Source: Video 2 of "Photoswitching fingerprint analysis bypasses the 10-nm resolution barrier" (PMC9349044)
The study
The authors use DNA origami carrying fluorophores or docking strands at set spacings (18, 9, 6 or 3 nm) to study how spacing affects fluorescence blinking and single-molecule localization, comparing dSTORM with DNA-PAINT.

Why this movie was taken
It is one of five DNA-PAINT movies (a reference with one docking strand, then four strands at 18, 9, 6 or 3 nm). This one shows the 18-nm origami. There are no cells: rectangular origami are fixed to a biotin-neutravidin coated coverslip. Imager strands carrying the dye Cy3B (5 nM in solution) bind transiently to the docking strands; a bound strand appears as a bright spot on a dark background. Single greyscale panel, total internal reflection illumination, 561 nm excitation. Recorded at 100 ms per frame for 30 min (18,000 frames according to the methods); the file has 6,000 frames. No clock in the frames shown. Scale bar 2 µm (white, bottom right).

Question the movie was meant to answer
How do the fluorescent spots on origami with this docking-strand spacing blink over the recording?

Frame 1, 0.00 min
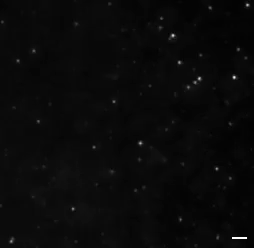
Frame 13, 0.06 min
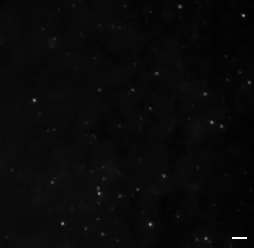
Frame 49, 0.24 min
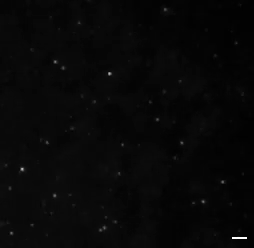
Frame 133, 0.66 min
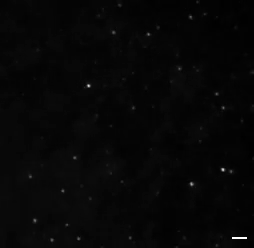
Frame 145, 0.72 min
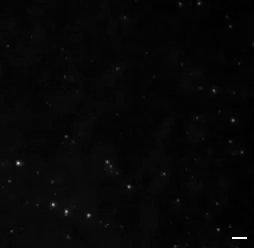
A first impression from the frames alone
Lit places are revisited about twenty times less often than origami docking predicts. Shown: nearly every image has a new set of spots. The notes' counts put the chance that a lit place is lit again half a minute or more later at about 5 in 10,000 beyond chance. Established: typical DNA-PAINT kinetics at 5 nM with four sites predict about 1 in 100. Inference: either docking sites are very many and rarely usable, or a large share of the spots are imagers sticking briefly to the coated glass. The one-strand reference also starts with about half, not a quarter, of the bound number seen here. At equal origami density (not known), a shared sticking background would explain that: one part docking per strand plus two parts sticking gives 3 for one strand and 6 for four. If so, averages over the whole field describe blinking at 18 nm poorly.

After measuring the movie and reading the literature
Most repeat flashes fall together by chance
In all five DNA-PAINT movies a place that has lit up once is only slightly more likely than any other place to light up again later, so most repeat flashes within 200 nm (the distance the authors used to call two flashes the same spot) are chance neighbours, and many flashes may be probes briefly sticking to the coated glass.

DNA-PAINT assumes that imager strands return to the same docking strands, so places on origami should light up again and again. I asked how true that is here.

First, the limits. No movie without origami, or with a non-complementary imager, exists, so the cause cannot be tested. The raw 18,000 frames and the authors' tracker are also missing.

In the 18-nm movie I located 28,503 spots and counted how often a lit place was lit again. Spots lasting seconds show clearly at short lags. Beyond half a minute the excess is only 3 to 6 in 10,000 per image, against 19-26 in 10,000 by coincidence; a control keeping pixel and codec phase gives 2.9±0.3 in 10,000. Drift, held frames and missed detection do not explain it; implanted sites are recovered at 71-83%. The same low rate appears in 4 of 4 other DNA-PAINT movies. The observation stands.

The factor of twenty does not. It uses textbook kinetics; the paper's plotted 0.15 s on and 150 s off would leave about a three-fold shortfall.

Why revisits are rare is inference. Revisiting does not follow strand number: relative to one strand it is 2.5, 1.0, 0.9 and 2.0. At long lags the 9- and 6-nm movies would need over 300 equal sites per square micrometre, more than origami can pack. But at 33-60 s lags the needed numbers are possible in four of five movies, so crowded origami losing sites to light remains open. A few 18-nm places do behave as docking predicts. I favour a minority of docking and a large share of imagers sticking to glass, about 60%. The reader's 1:2 arithmetic predicts an eight-fold ratio and is not supported.

The consequence may matter more. The paper's PAINT kinetics group spots within 200 nm over the recording. In these movies 83-100% of late coincidences within that radius are chance. Grouping the real localizations gives nearly the same event counts and off-times as scrambled ones, in five of five movies, though bright spots keep a small true excess. Random flashes without sites also fit the published on-event histograms, read by eye, within 2-3%. The longer off-time of the one-strand sample may thus partly reflect sparser flashes. This is suggestive: my frames are one in thirty and my grouping is simpler. It does not touch the dSTORM energy-transfer result.

Recognising non-specific imager binding by its lack of repeats is known (PMC12982735). Its size here, and its possible effect on Fig. 1f, I did not find in print.

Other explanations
1. Very many origami, each site rarely usable or lost to light within minutes. For: early-lag site numbers are physically possible in 4 of 5 movies; excess falls with lag at 18 nm; site loss is established (PMC6321339). Against: at 9 nm the long-lag numbers, and at 6 nm all lags, exceed packing; the densities still needed are far above ordinary sparse origami surfaces (my knowledge). 22%.
2. Ordinary docking at the paper's slow kinetics (duty about 1e-3). For: within 3x of the 18-nm value. Against: 4-9x above the other four movies; no four-fold strand effect. 13%.
3. Artefact (drift, codec, held frames, missed detection). For: pixel-locking inflates the crude excess. Against: peak at zero at all lags, phase-preserving control, implanted sites recovered at 71-83%. 5%.
4. The reader's 1:2 docking-to-sticking arithmetic. At equal origami density it predicts revisits per lit place 8 times the reference (4x duty, 2x docking share); measured 0.9-2.5 in 4 of 4 four-strand movies. Not supported as stated.

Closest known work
Nearest: PMC12982735 (passages opened) separates docking from non-specific DNA-PAINT events by whether binding follows predictable repeated kinetics, removing >90% of non-specific signal. Same principle; it is cell and tissue data. What is left as new: the size of the effect in these origami movies, and that 200-nm whole-stack grouping of them is nearly indistinguishable from scrambled data.
PMC6321339 (passages opened): origami on BSA-biotin/streptavidin; docking sites lost to light; unspecific binding called rare and easily detected between origami; noise events limit long dark times. Same kind of surface; opposite balance, and it supports rival 1.
PMC7820506 (passages opened): non-specific imager binding in unlabelled tissue, reduced by repeat docking strands.
PMC13197066 (passages opened): models this paper's dSTORM fingerprints; passages do not discuss PAINT kinetics.
Six searches found no paper on this in these data.

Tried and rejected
Block-wise drift correction found no reliable peak (z<6); displacement maps showed none was needed. The ring background over-reads through pixel-locking and was replaced by 8-px shifts. The dSTORM reference failed as positive control (z 1.8-2.8), so sites were implanted. Brightness cuts did not raise revisiting (18 nm: 2.9e-4 at >5, 2.4e-4 at >30). Hot places carry about 40% of the 18-nm excess. My earlier claim that site density rules out pure docking was weakened: at 33-60 s lags it does not.

